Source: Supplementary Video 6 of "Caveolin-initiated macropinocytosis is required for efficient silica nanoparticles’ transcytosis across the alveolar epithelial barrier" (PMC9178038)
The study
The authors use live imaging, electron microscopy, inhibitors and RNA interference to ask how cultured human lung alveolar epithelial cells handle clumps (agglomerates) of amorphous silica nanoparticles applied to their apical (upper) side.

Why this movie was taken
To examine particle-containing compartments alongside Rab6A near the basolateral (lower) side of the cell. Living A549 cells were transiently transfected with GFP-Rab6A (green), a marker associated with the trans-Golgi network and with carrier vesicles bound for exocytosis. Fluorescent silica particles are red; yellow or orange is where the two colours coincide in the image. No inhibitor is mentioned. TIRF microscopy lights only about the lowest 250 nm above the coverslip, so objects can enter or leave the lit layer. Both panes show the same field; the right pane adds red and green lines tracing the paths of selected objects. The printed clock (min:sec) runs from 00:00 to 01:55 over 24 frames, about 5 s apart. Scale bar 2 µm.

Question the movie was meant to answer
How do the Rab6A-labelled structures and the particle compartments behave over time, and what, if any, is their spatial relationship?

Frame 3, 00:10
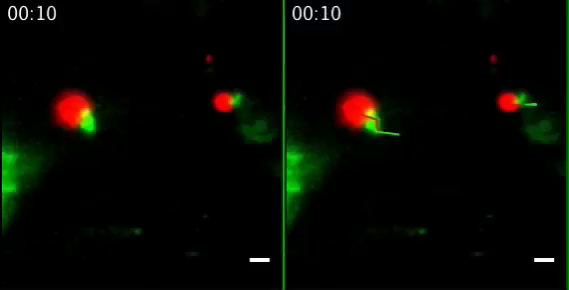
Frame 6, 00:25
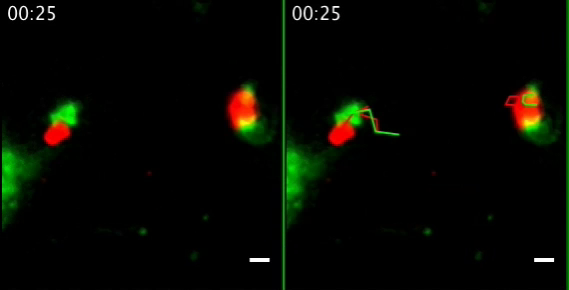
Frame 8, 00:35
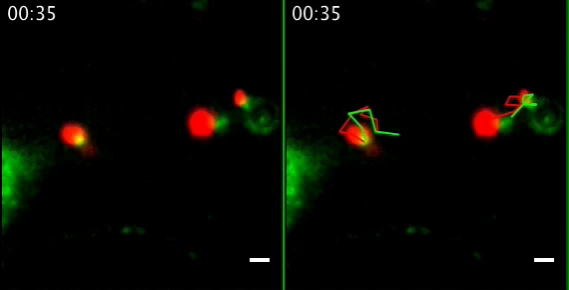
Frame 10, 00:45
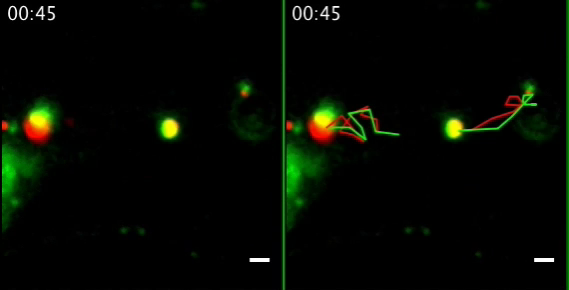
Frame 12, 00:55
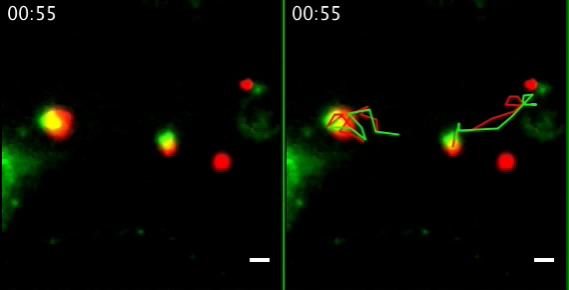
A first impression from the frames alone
Rab6A repeatedly sits at, or on the way from, the place the silica occupied one frame earlier. Seen: comparing each Rab6A position with the silica position in the previous frame gives approximate matches in several independent objects. First pair: 00:05, 00:10, 00:25, 01:00 and 01:35. Second pair: 00:10, 00:40, 00:55, 01:10 and 01:40. Beyond the tracked pairs, the separate Rab6A body at 01:35 lies on the straight path from the neighbouring silica of 01:30. The faint Rab6A by the upper cluster at 01:35 lies between its 01:30 and 01:35 silica positions. The satellite's Rab6A at 01:35 lies near its path. The solitary Rab6A body at 01:45 is close to the compact silica of 01:40, and the faint Rab6A at 01:55 lies between the dim silica of 01:50 and 01:55. Inference: the notes treated lag as a caveat for each pair; its recurrence across objects suggests one systematic cause. Rab6A may lie on the silica compartment itself, with Rab6A recorded before silica, so trailing and some side swaps would be displaced images of one organelle. A real trailing partner remains possible. Exceptions are 00:45 (near coincidence after a long step), 01:15, 01:20 in the first pair, and 01:45 in the second pair. Bright silica without Rab6A at 00:55-01:00 argues against simple spectral bleed-through.

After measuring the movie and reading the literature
Rab6A's apparent trailing fits a colour-recording delay
In one movie, the green Rab6A spots tend to sit where the red silica was about two seconds earlier, which would happen if the two colours were photographed one after the other, though a real partner pulled along behind is not ruled out.

The deciding experiment, both colours at once or colour order reversed, is not in this data set, and the delay between colours is not printed. What follows is a measured lag in one movie with an inferred cause.

The paper reads this movie as a Rab6A-marked Golgi granule linked to a silica compartment, the two turning round one another like globes. The first reader noticed that Rab6A tends to sit where silica was a moment before. Without any tracking, the Rab6A image resembles the previous silica image more than the next in 17 of 22 frames (p=0.004). Silica compared with itself shows no such bias, and a synthetic inverted lag flips the sign. The fitted delay is 0.43 frame in each of the two tracked pairs; pooled, 0.40 frame, about 2 s, range 0.25-0.55.

The effect is narrower than first written. Rab6A is nearer to the previous than to the current silica in only 17 of 36 pair-frames, and the left pair alone favours previous over next in 11 of 21. The upper cluster alone is not significant (13 of 22, p=0.38), and the 01:55 example fails. 'Slightly less than half a frame earlier, on average' is the fair statement.

Methods say the colours were acquired sequentially, 100 ms each. Green first, with a gap near 2 s, would explain the lag, but order and gap are inference. A single randomly moving object recorded twice nearly predicts the distances, and what remains is close to ordinary motion between exposures.

Three things hold the conclusion back. A real partner towed behind silica, with some motion of its own, produces the same lag, residual and step sizes in simulation; only a smooth follower is disfavoured. Blob sizes in the two colours do not match well. And 0 of 3 other movies shows the lag, though all three move too little to reveal it. Some bright silica has no Rab6A, which argues against bleed-through and means Rab6A marks only some compartments. Small offsets persist in blebbistatin, where a constant 2 px shift could be registration or anatomy, so a short tether beneath the lag is possible.

The artefact is known: slow switching makes one two-colour particle look like two. New here is only its measured bearing on this movie. Co-movement of Rab6A with silica stands; separation, side-swapping and propulsion should not be read from these frames, two of which appear to be Fig. 6A-B, without a simultaneous recording.

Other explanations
1. Real partner towed behind silica (about 20%). A smooth follower with 0.4-frame (2 s) relaxation gives lag 0.40 and a step ratio of 0.85 (0.67-1.06); observed Rab6A/silica ratios are 1.13 (0.93-1.50) and 1.28 (0.96-1.67), which leans against it without excluding it. A follower with its own jitter gives lag 0.39, residual 8.1 px and ratio 1.04 (0.80-1.33): not distinguishable from a recording delay. It must follow with the same lag in both pairs. Sequential acquisition favours the delay.

2. Linked globes rotating and moving together with no lag (about 5%). A simulated rotating tether gives no previous/next difference on average (95% -4.1 to 4.2 px). The left pair's mean difference of 3.8 px is inside that range, the right pair's 7.7 px is outside. A short tether plus a recording delay remains open.

3. Spectral bleed-through: bright silica without Rab6A at 00:55-01:00 and in the upper field at 01:45-01:55 argues against it.

4. Fixed colour misregistration: S7 has a constant 2 px sideways shift and S6 fits include 2-3.6 px. It contributes but cannot give a time direction.

5. Chance from shared jitter: a plain offset-displacement correlation would be biased; the previous-versus-next test is not, and rejects chance field-wide, though not for the upper cluster alone.

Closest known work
PMC4658086 (opened) is nearest: during slow filter switching a single moving two-colour particle can look like two adjacent single-colour particles; shown for axonal viral particles. Same kind of artefact; different cell, cargo and hardware. All that is left as new is the measured lag in this one movie and its bearing on the tether reading.
PMC3984138 (opened): non-simultaneous imaging of fast vesicles confounds colocalization; tests delays in multiples of 5.7 s and offers a matching method.
PMC9178038 (source, opened): reports coordinated, tethered pairs; no lag found in the passages read.
PMC11406995 (abstract opening only): Rab6 binds nascent secretory vesicles in virus egress; different cargo.

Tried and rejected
Full one-frame lag: fits worse than 0.4 frame. Size matching as an identity test: no support. Step-size ratio to rule out a towed partner: leans against a smooth follower, cannot exclude a jittery one; an earlier, stronger reading was withdrawn. S7: none (p=0.63-0.86), nearly static, silica self-correlation 0.95-0.97. S4: none (p=0.30-0.38), self-correlation 0.82-0.92, confocal, different dye. S3: none (p=0.97), z-stack projection with mostly silica-free rings. S8: not testable. The right pair before 00:30 was left out because two silica objects overlap.

